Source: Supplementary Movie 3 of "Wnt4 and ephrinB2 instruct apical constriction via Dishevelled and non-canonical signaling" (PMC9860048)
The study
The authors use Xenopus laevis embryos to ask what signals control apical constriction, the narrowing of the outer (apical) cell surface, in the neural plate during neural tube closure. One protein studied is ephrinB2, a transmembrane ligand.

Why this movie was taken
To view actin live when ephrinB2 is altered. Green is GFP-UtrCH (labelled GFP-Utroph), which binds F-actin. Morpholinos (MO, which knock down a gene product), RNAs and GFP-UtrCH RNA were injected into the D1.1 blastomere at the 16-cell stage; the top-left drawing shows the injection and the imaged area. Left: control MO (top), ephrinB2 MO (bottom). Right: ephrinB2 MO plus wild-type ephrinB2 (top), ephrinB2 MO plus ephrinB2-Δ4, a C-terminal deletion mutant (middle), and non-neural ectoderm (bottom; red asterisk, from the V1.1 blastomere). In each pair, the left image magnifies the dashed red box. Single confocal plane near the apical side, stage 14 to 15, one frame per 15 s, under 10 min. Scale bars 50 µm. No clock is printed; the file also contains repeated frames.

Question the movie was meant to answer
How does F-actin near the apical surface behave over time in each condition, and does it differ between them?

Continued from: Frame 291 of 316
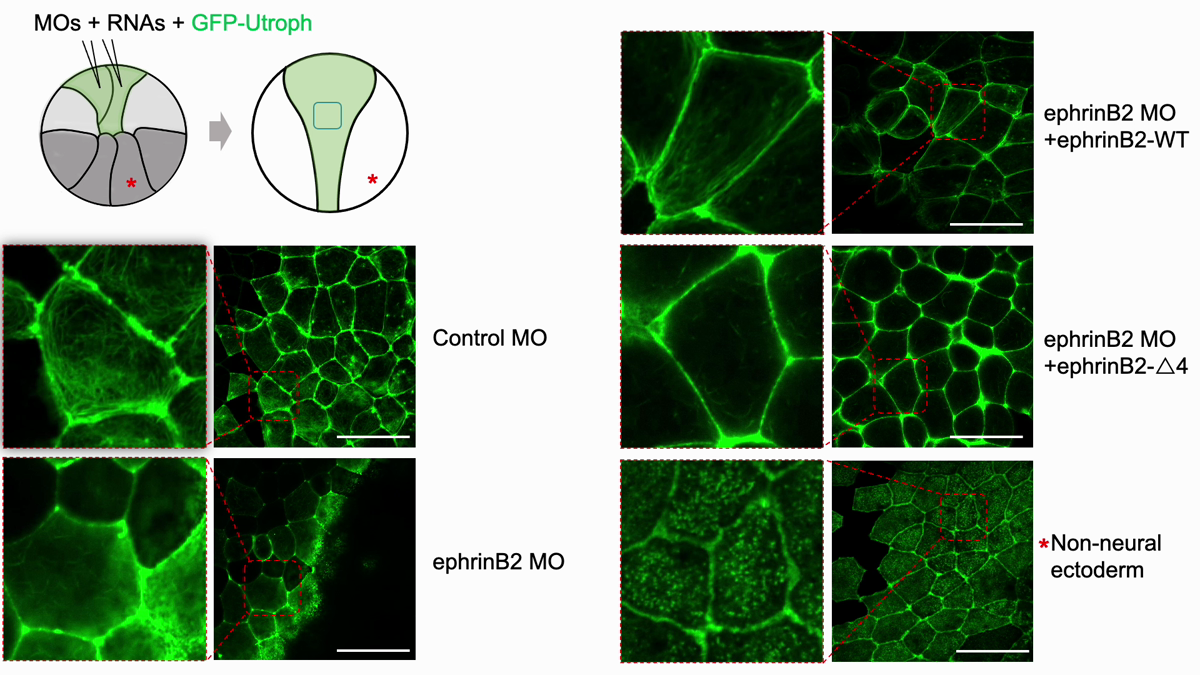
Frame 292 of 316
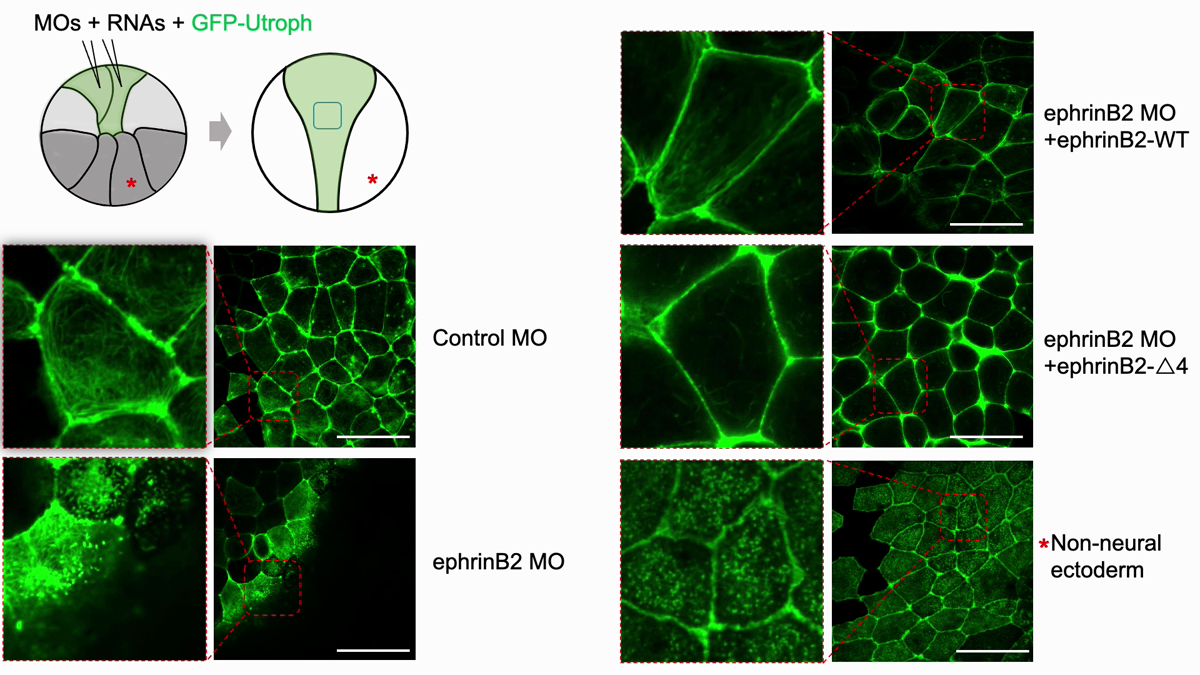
The ephrinB2-depleted cells drop further through the focal plane, which now samples their outermost cortex. In one step the tissue edge moves inward by about a cell width, and the hazy magnified apex becomes a bright field of puncta and short rods. Its neighbours follow in spatial order: dense puncta on one, then only scattered puncta with no outline on the one beyond it. That gradient fits a single section cutting from cortex up into protruding tips, probably microvilli, across a tilted or domed surface, rather than a burst of actin assembly.

Between the puncta, the brightest cell shows a fine, short-filament texture. My last note was therefore too firm about missing fibres: depleted cells carry some cortical mesh, and what remains unseen is long, spanning bundles. As a probable replay of the run-up to frame 146, this adds no second event.

Control, rescue and Δ4 cells show no clear change; non-neural puncta re-pattern slightly without constriction.

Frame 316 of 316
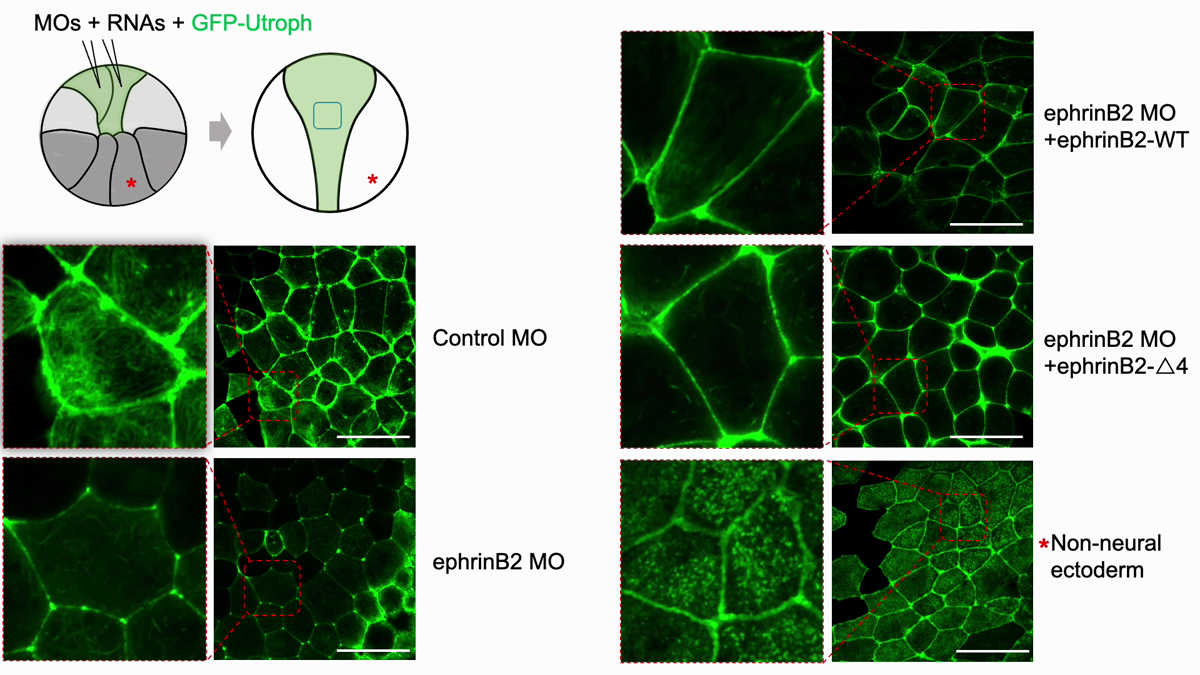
The control cells did not rebuild their dense medial mesh: everything but a strip of tissue at the border vanishes, then the opening view returns in one step. This is the only restart of the control clip, so all the earlier control frames form one continuous recording, about 12.5 min if images are 15 s apart. Across it the magnified apex does not shrink; its area ends about 4% larger than it began. Its filaments rearrange substantially within about 2 min. Dense mesh gave way to curved fibres twice, before and after the abrupt return of the mesh near frame 182, while medial signal sagged each time. Repeated focus drift therefore explains much of that apparent direction, although genuine actomyosin rearrangement continues alongside it.

The ephrinB2-depleted cells likewise go dark and return with broad outlines and a few faint filaments, so nothing recovered. The wild-type rescue fibres dim while the outline holds, Δ4 centres stay sparse, and non-neural puncta re-pattern; these are all replays.

Overall, conditions differ most in medial F-actin organisation. Depletion and Δ4 both leave few long fibres, while wild-type ephrinB2 restores them, so the C-terminus probably helps organise this pool. Focal depth limits that comparison, and myosin and force remain untested here.

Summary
Neural plate cells narrow their apices by coupling a junctional actin belt to a medioapical network that myosin can pull on. Control cells show both pools, with a dense mesh (frames 1, 192) and curved fibres along one side (frames 133, 291). Wild-type rescue cells carry long fibres between junctions (frames 1, 231, 249). EphrinB2-depleted cells have thin junctions and faint, short filaments. Δ4 cells keep thick belts but only short, changing medial filaments. Non-neural cells rearrange apical puncta without forming long fibres.

No magnified neural apex clearly narrows: control area ends about 4% larger, and Δ4 and rescue outlines hold within a few per cent where they can be traced. This is not surprising over minutes, because apical constriction in this tissue mainly occupies the second phase of closure [PMC9340557].

Each image is held for about six frames, so six frames represent about 15 s. The control recording runs once, about 12.5 min, to frame 309; rescue and Δ4 run about 10 min and restart at 243 and 249; depleted cells run about 6 min (restarts at 152 and 304) and non-neural about 5 min (134 and 267). The abrupt return of medial actin in controls (frame 182) and rescue (frames 79–91 and 200–207) is not a replay: cell tops across most of the field brighten at once while junctions stay put, which fits refocusing. The depleted tissue sinks out of the plane before its clip ends (frames 134–146, repeated at 286–298).

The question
Partly answered. Medial F-actin differs between conditions: it is dense and remodelling in controls (frames 1, 133, 231), sparse after depletion (frame 1), fibrous again with wild-type ephrinB2 (frames 1, 249) and sparse with Δ4 (frames 133, 249). Non-neural ectoderm stays punctate (frame 1). EphrinB2 therefore probably supports medial actin organisation through its C-terminus.

The dynamics are less clear. The control medial pattern loses about half its similarity to itself in 1.5–2 min, so the network really turns over, and Δ4 filaments also change. The slow fading and sudden return of medial signal, in controls and rescue alike, follow focal depth and should not be read as pulses. Depth also limits the main comparison: at its dimmest (about frame 77) the rescue cell's medial signal falls to that of the depleted cell, although controls stay well above it even at their lowest. Apical size does not clearly separate control from depleted fields. One magnified region per condition, without a myosin marker, cannot establish contractility.

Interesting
First, apical actin may be layered. Refocusing replaces the control cell's curved bundles with a fine mesh within 15 s (frame 182), and bundles reappear as signal sags; depleted cells show puncta, probably microvilli, when their surface is grazed (frame 292). Puncta, mesh and bundles may lie at successive depths. Confidence is moderate that depth changes the view, low on the order. Matched z-stacks with a microvillar marker could test it.

Second, the rescued cell's fibres are far more parallel than this control cell's mesh (frames 1, 249). Restored ephrinB2 could alter network architecture, or the cell may be stretched. But a control cell in the study's Ror2 movie carries equally aligned fibres, so natural variation between cells is a strong alternative. Fibre alignment across many cells and RNA doses would decide.

Third, Δ4 cells thicken actin into wedges at vertices while their centres stay sparse (frame 249). The two pools may be regulated separately. Cells depleted of Wnt4 and given Wnt5 in the study's Wnt4 movie also show thick junctions with sparse centres, so this need not be an action of the truncated protein. Z-stacks, tagged Δ4 and junctional recoil after ablation would help.

